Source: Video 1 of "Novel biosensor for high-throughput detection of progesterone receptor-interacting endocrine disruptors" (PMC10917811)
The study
The authors built a mouse hepatoma (Hepa1 Tet-off) cell line carrying a fluorescent chimeric receptor, and test how it behaves when cells meet hormones, drugs or river water extracts. The chimera, GFP-GR-PR, joins GFP and the N-terminal part of the human glucocorticoid receptor to the ligand-binding domain of the progesterone receptor.

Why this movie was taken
It is the live-cell recording with the natural hormone, progesterone, at 100 nM; companion movies use the drug RU-486 or vehicle (ethanol). Green is GFP-GR-PR. Orange is mCherry-NF1, a nuclear protein used to mark the nuclei in living cells. Both are shown overlaid in one panel. Single-plane spinning disk confocal images, 40X objective, 37 °C. The paper states one image every 10 min for 2 h, but the file holds 72 frames, so the time per frame is unsure. No clock or scale bar is seen in the frames checked.

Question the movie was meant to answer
Does the distribution of GFP-GR-PR within cells change during progesterone treatment, and if so how, when and in which cells?

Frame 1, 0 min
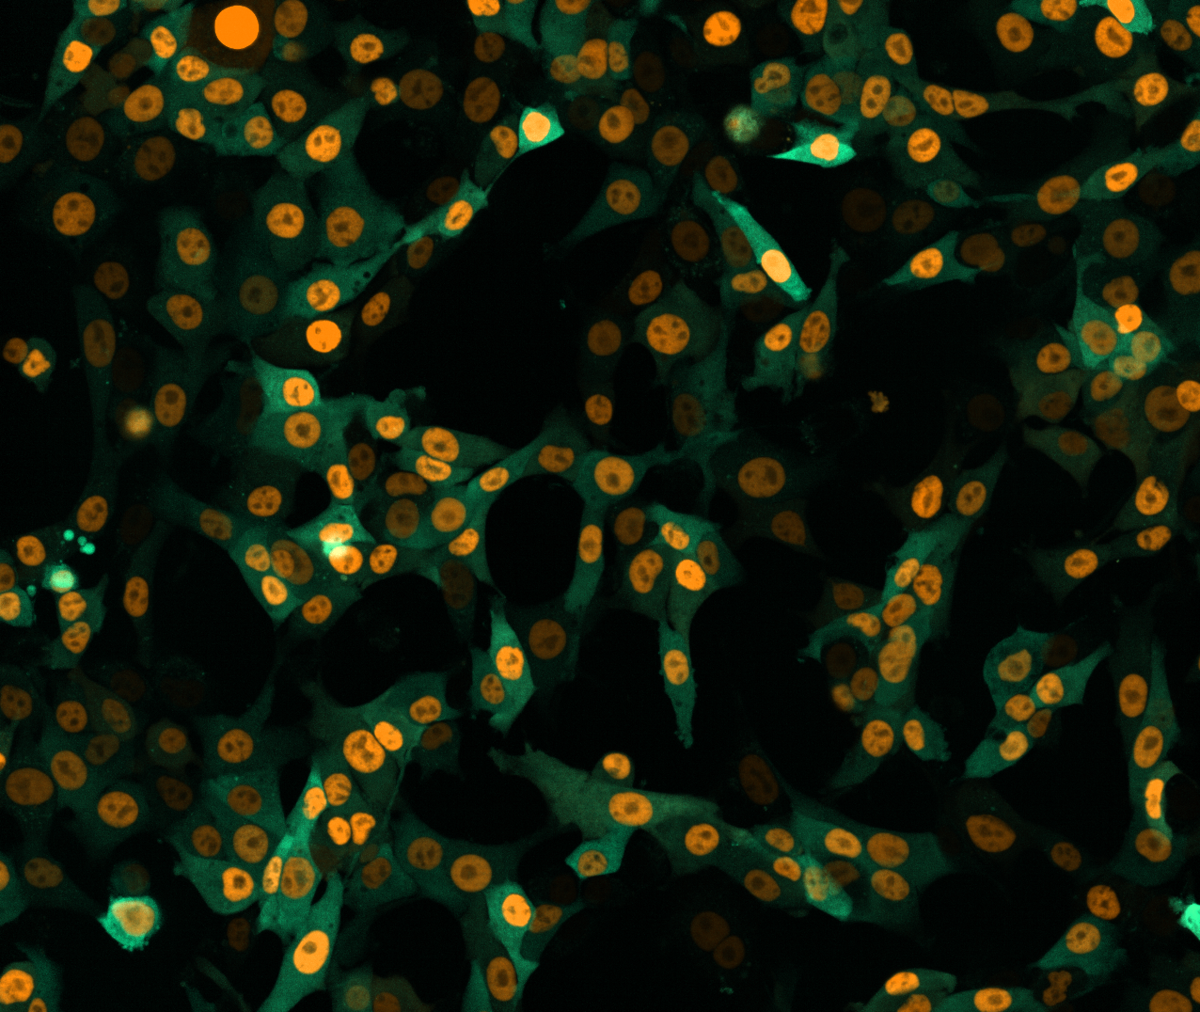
These mouse hepatoma cells carry a hormone sensor whose location reports its state. In GFP-GR-PR, the progesterone receptor's ligand-binding domain decides which hormone is recognised, while the glucocorticoid receptor part probably governs where the protein resides. Unliganded glucocorticoid receptor is known to be held largely in the cytoplasm by Hsp90-containing chaperone complexes. Hormone binding reshapes the receptor, favouring its recognition by importins and passage through nuclear pores. Progesterone, a lipophilic steroid, should cross the plasma membrane freely, so the experiment asks whether 100 nM is enough to send the chimera into nuclei.

At this point the receptor looks mostly cytoplasmic, as expected for the unliganded state: GFP-GR-PR fills cell bodies and their tapered processes diffusely, while mCherry-NF1 dominates the nuclei and is excluded from what are probably nucleoli. Some receptor may already be nuclear, since the strongest expressers have paler nuclei, but the bright NF1 overlay makes a small nuclear pool hard to judge. Receptor levels differ widely between neighbours, and some NF1-positive cells have almost none, so responses must be read cell by cell. Most cells are spread and attached; a few bright, rounded ones are probably dividing, dying or detaching and are poor guides to hormone response.

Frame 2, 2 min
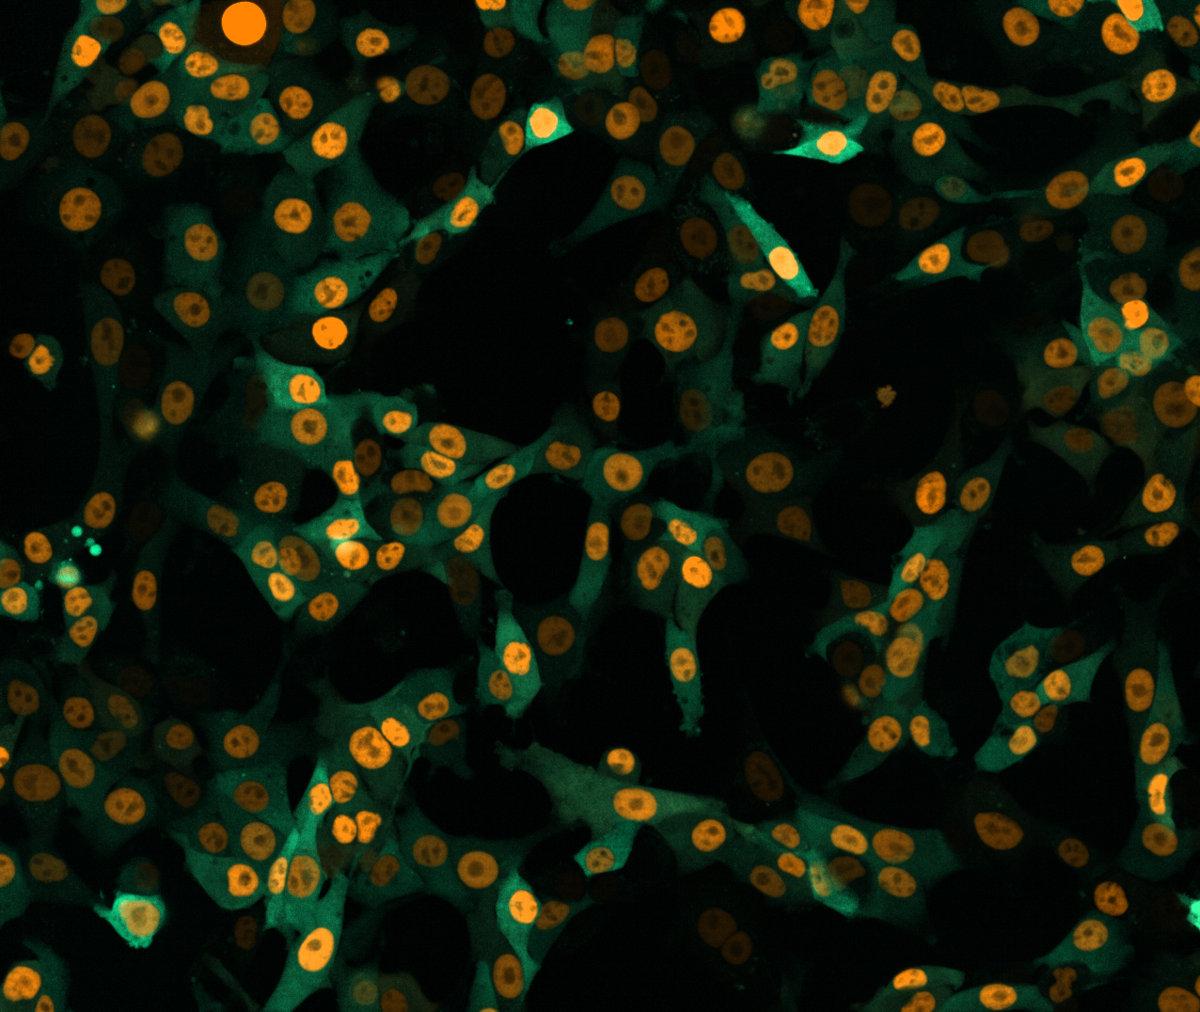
GFP-GR-PR has not visibly moved into the nuclei. It still fills the cell bodies and tapered processes, and neither the strong nor the moderate expressers show cytoplasmic clearing or a clear gain of receptor over the NF1-marked nuclei. The whole field shifts together slightly, so this is not cell migration. The dimming of a rounded cell is more likely a change in focus than receptor loss.

A lag is plausible even though progesterone probably crosses the membrane within seconds: the chimera must still bind hormone, rearrange its chaperone complex and accumulate through nuclear pores faster than it leaves. For the glucocorticoid receptor, accumulation after hormone typically takes several minutes to tens of minutes. The early steps may therefore already be under way, since a diffuse GFP signal cannot report binding itself. The uncertain frame interval and time of hormone addition prevent a precise estimate of this lag.

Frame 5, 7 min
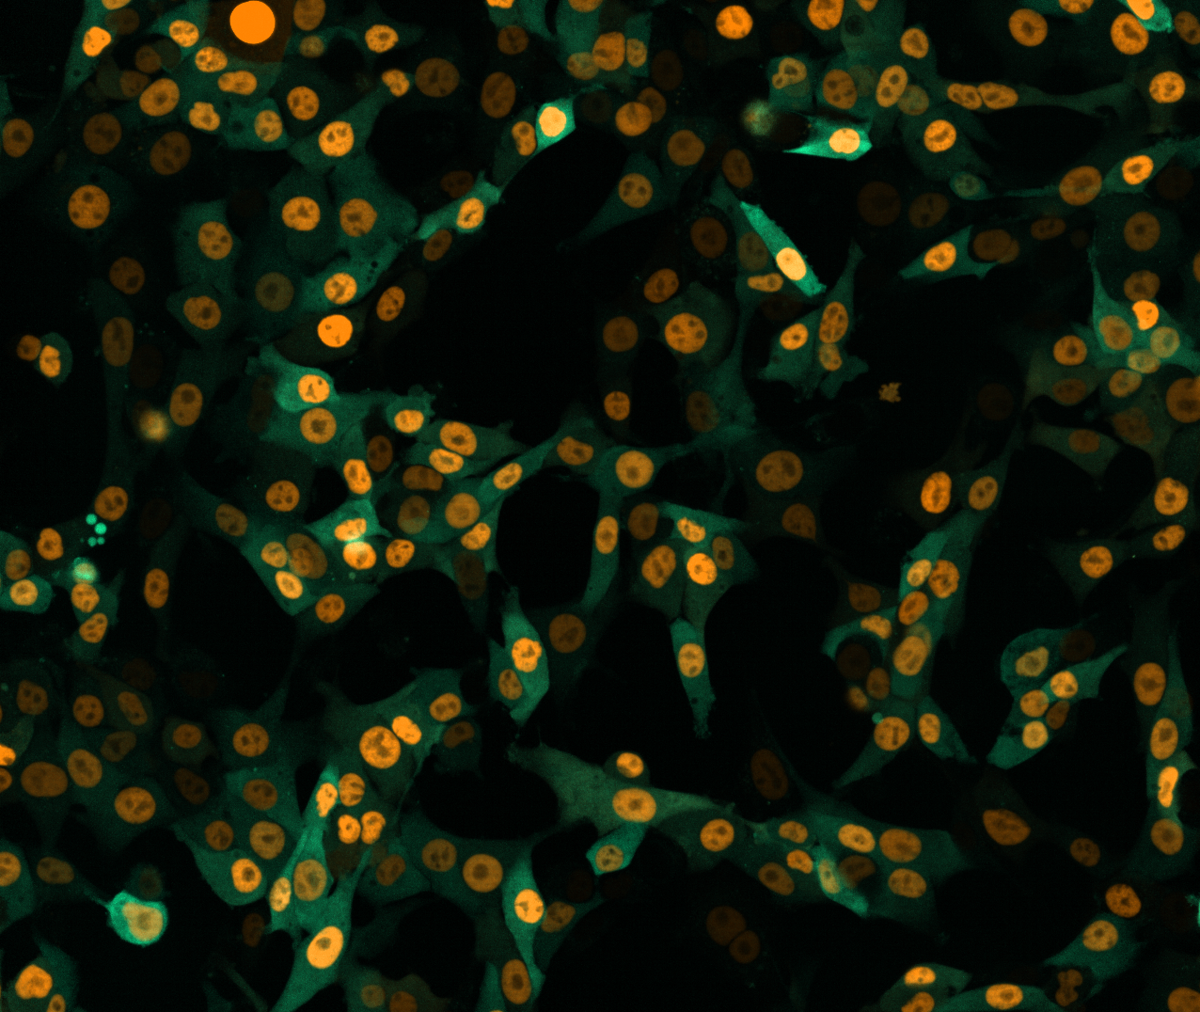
Receptor is starting to accumulate in the nuclei, though most GFP-GR-PR is still cytoplasmic. The typical nucleus-to-cytoplasm ratio of receptor rises from about 0.63 to 0.74, small in any one cell but shared across the expressers. It appears in moderate-to-strong expressers, such as the spindle-shaped cell near the upper centre, as NF1-marked nuclei that grow slightly paler while GFP is added to the mCherry signal. A cell with an extremely bright NF1 nucleus and no receptor shows no change, and in the vehicle companion movie the ratio stays flat, so neither a global brightness shift nor NF1 bleaching explains the gain. The onset differs between cells, and many nuclei are still darker than their cytoplasm.

Import of hormone-bound chimera has therefore probably begun to outpace export and cytoplasmic retention. The cytoplasm looks little changed this early, as its receptor pool is large and a small transfer enriches the nucleus before visibly depleting the cell body. Meanwhile some cells ruffle and reshape their edges, most likely ordinary motility, since nothing here links it to receptor movement.

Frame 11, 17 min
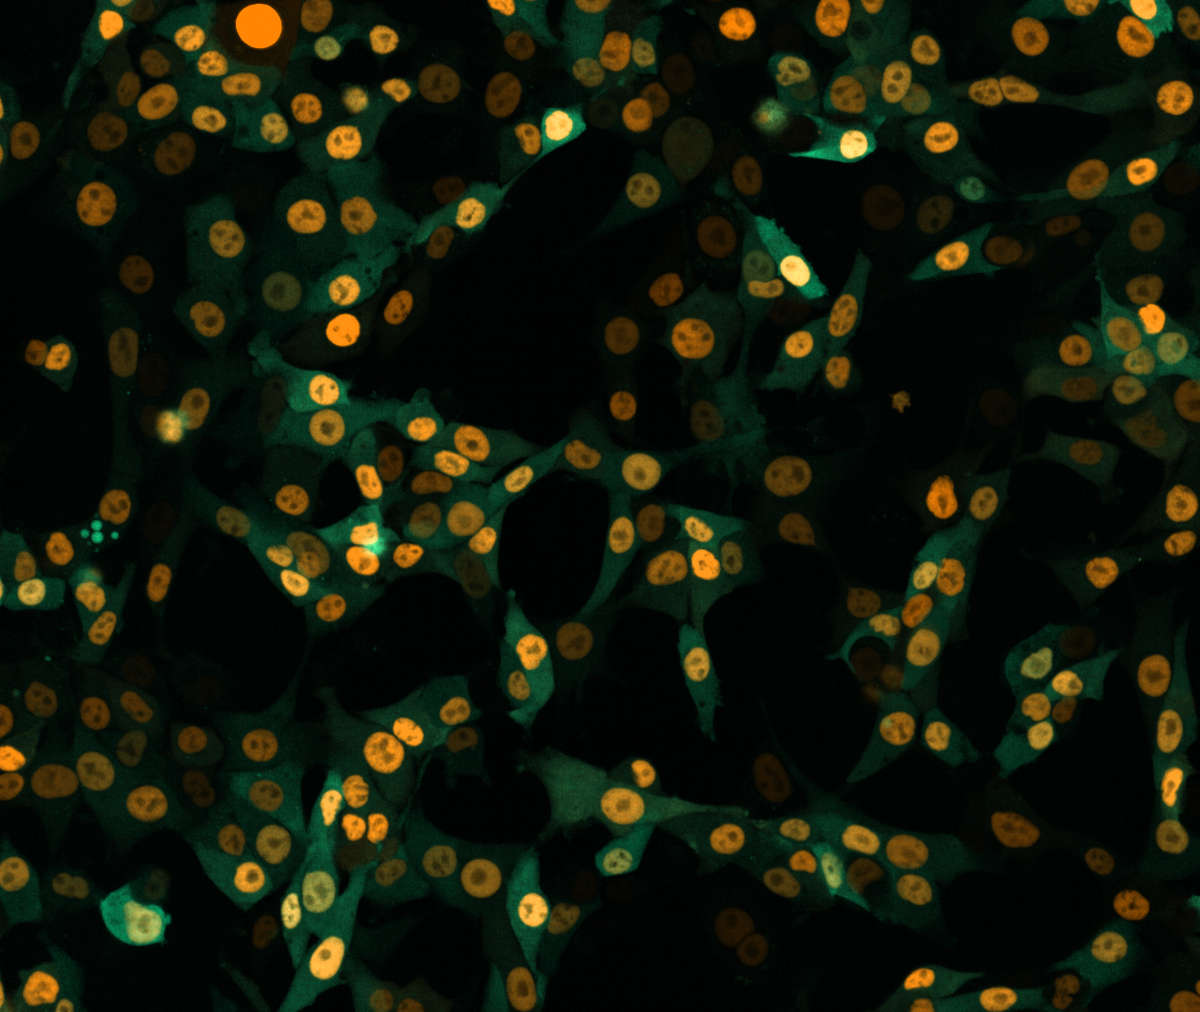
The chimera is now accumulating in nuclei across much of the population, extending the onset seen at 7 min. Receptor in the typical nucleus has risen about 1.5-fold since the start and now slightly exceeds that in the surrounding cytoplasm, so many cells have just passed the point of equal concentration. NF1-marked nuclei of receptor-expressing cells have paled steadily, including the spindle-shaped cell below the central cluster. The gain is clearest where NF1 is weak and masks GFP less. A receptor-free cell with very bright NF1 keeps its original signal, so a global mCherry loss is unlikely. Cytoplasm is dimmer by about a quarter in the typical expresser, as transfer from the cell body predicts, but much receptor remains there. The gradual rise fits continuing import with nuclear retention, probably by chromatin binding, rather than a synchronous switch. The nucleolus-like areas stay dark.

One cell in the upper centre loses its compact NF1 nucleus between about 12 and 14 min, and the marker spreads through a larger, rounded body. This is probably nuclear envelope breakdown at mitosis; the mixing of NF1 and receptor there is not hormone-driven import.

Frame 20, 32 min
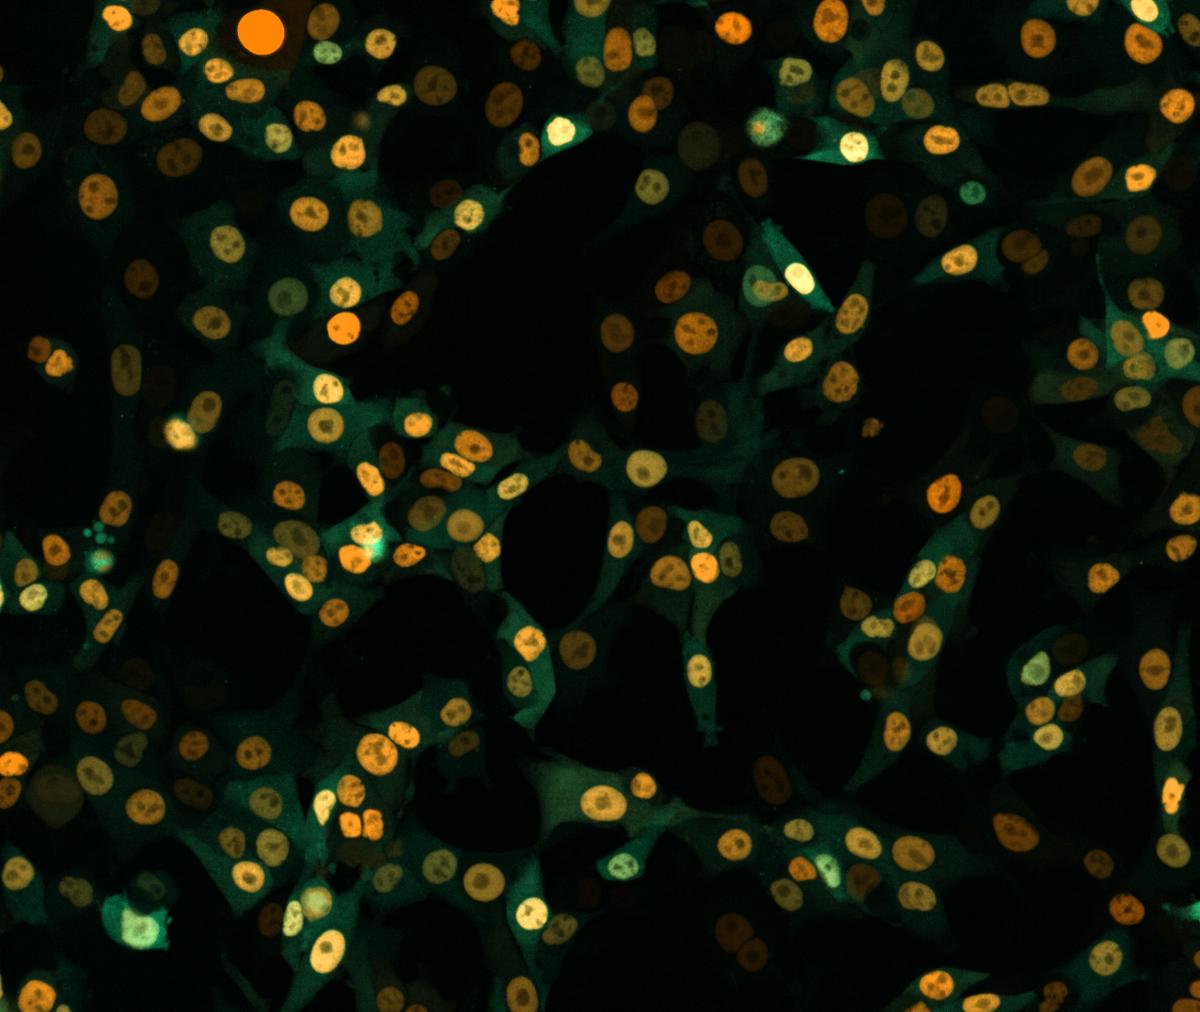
GFP-GR-PR continues to move from cytoplasm to nucleus, and both halves of that transfer are now easier to see. Nuclei of receptor-expressing cells pale further toward the mixed GFP-NF1 signal, including the spindle-shaped cell below the central cluster, while the surrounding cytoplasm dims in many of them. GFP bleaching could darken cytoplasm but would not enrich nuclei, and receptor-poor cells with bright NF1 keep their original signal.

The gain is gradual, with no sharp step. Nuclear entry of hormone-bound chimera probably still exceeds exit, with chromatin binding helping to retain it. Nucleolus-like areas remain dark, so receptor does not fill the nucleus evenly. Transfer is incomplete: the broad triangular cell at lower centre has a paler nucleus but retains much cytoplasmic receptor.

A cell near the lower-left edge replaces its compact NF1 nucleus with a faint, larger rounded body, probably another mitotic envelope breakdown; its mixed signal should not be counted as import.

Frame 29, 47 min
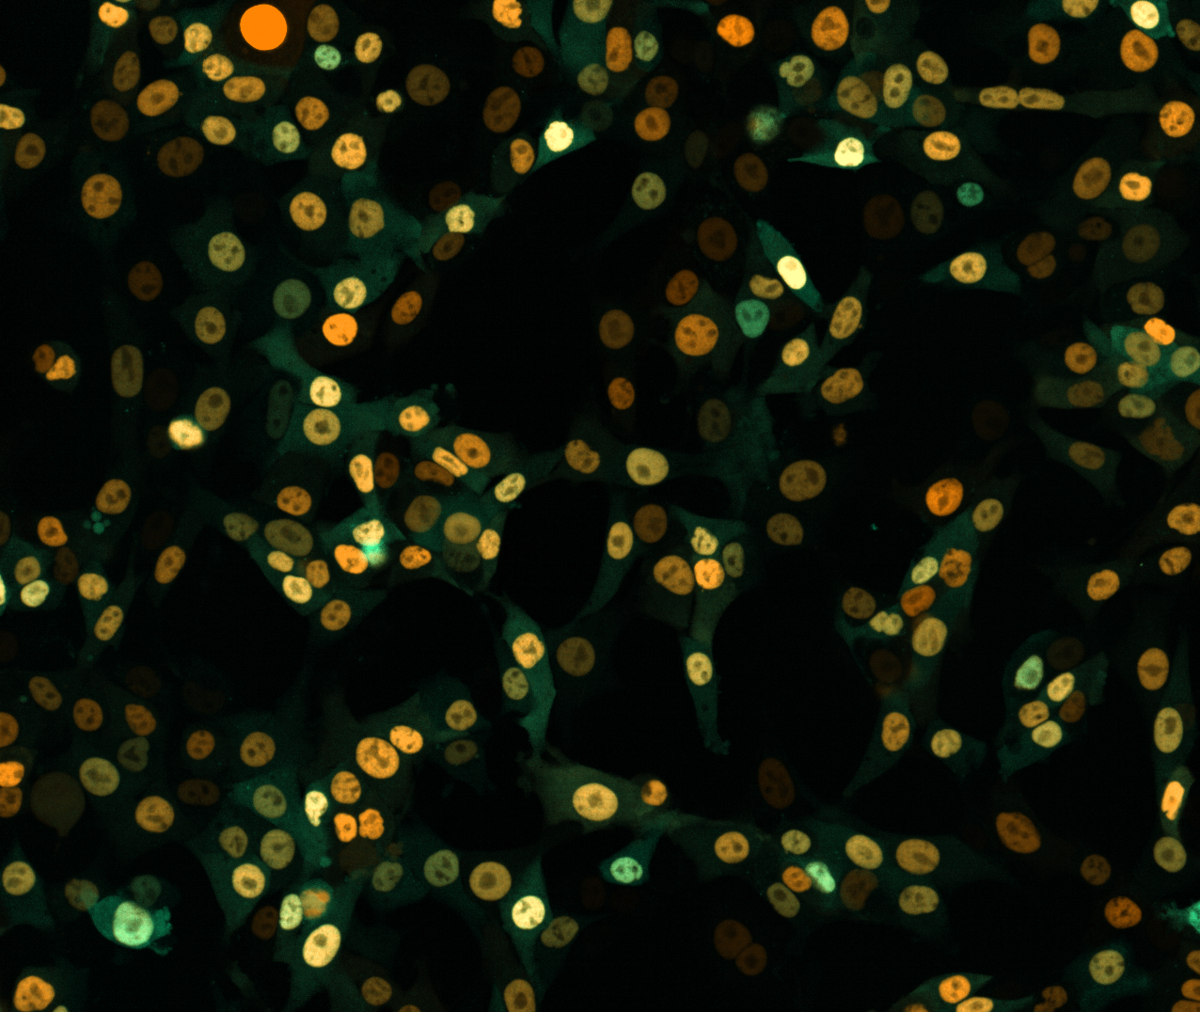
The chimera is still shifting toward nuclei, and cells with little NF1 now show this most directly. Just below the strongly expressing spindle cell near the upper centre, a weakly NF1-marked cell brings a receptor-rich nucleus into clear view, with dark nucleolus-like areas. Its separation from an overlapping neighbour makes the nucleus easier to see, but its receptor was already rising during the overlap, so the gain is real import. In the very bright cell near the lower-left edge, the nucleus now stands out from dimmer cytoplasm, although this cell is also reshaping.

Across the expressers, nuclei gain nearly another fifth in receptor over these 15 minutes, and the typical cytoplasm has fallen to about half its starting level. Hormone-bound receptor is therefore probably being kept in the nucleus by continued import and chromatin binding, as the cytoplasmic pool runs down. Bleaching contributes less: in the vehicle companion movie the cytoplasm loses only about 14% by this time, with no shift to the nucleus. The strong spindle cell and the broad triangular cell still hold cytoplasmic receptor, but their nuclei are now far richer. They are therefore responding, and perhaps simply have a large pool left to empty.

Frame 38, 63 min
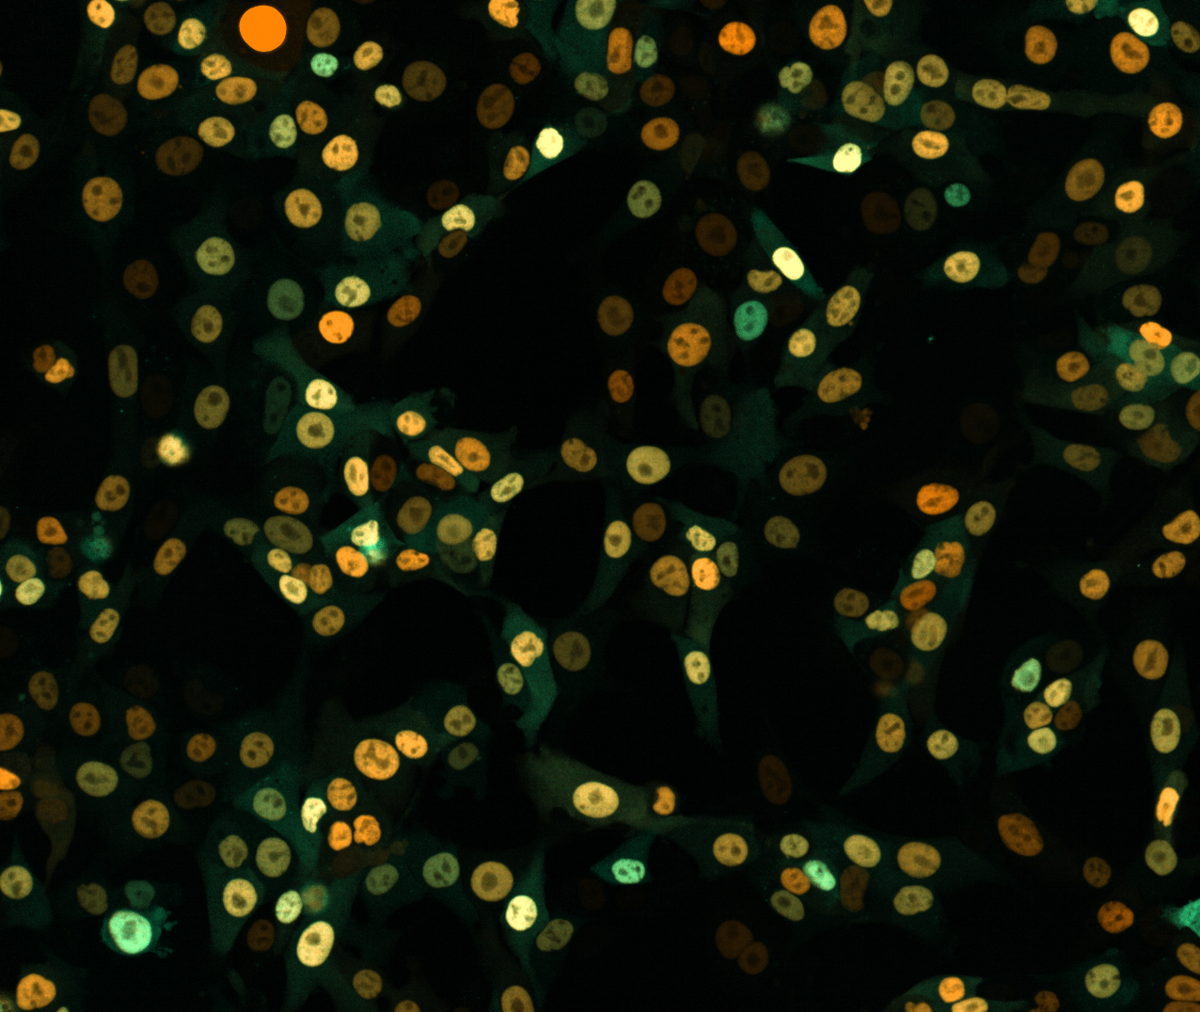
Nuclear accumulation of the chimera is slowing but has not stopped. Nuclear receptor rises about 10% over these 16 minutes in the typical expresser, and the weakly NF1-marked nucleus below the upper-centre spindle cell gains nearly a fifth. Nuclei are now about four times as rich in receptor as the cytoplasm, and roughly three quarters of the eventual nuclear gain is complete. Hormone-bound receptor is probably approaching a balance in which import matches export while chromatin binding keeps most of it nuclear. The very bright cell near the lower-left edge now has a round, receptor-rich nucleus with its cytoplasm drawn in around it, so shape change may account for part of its contrast.

The broad triangular cell needs a caution: its cytoplasm carries some NF1, which tints the overlay there. The receptor itself has largely left that cytoplasm, so this cell retains hormone-bound receptor normally.

Near the left edge, the mitotic cell noted at 32 min divides. Dark paired plates, probably separating chromosomes, appear at about 50 min, two bodies at about 52 min, and NF1 begins to collect again in two nuclei from about 55 min. By 63 min both are distinct in respreading cytoplasm, so their envelopes are probably importing again.

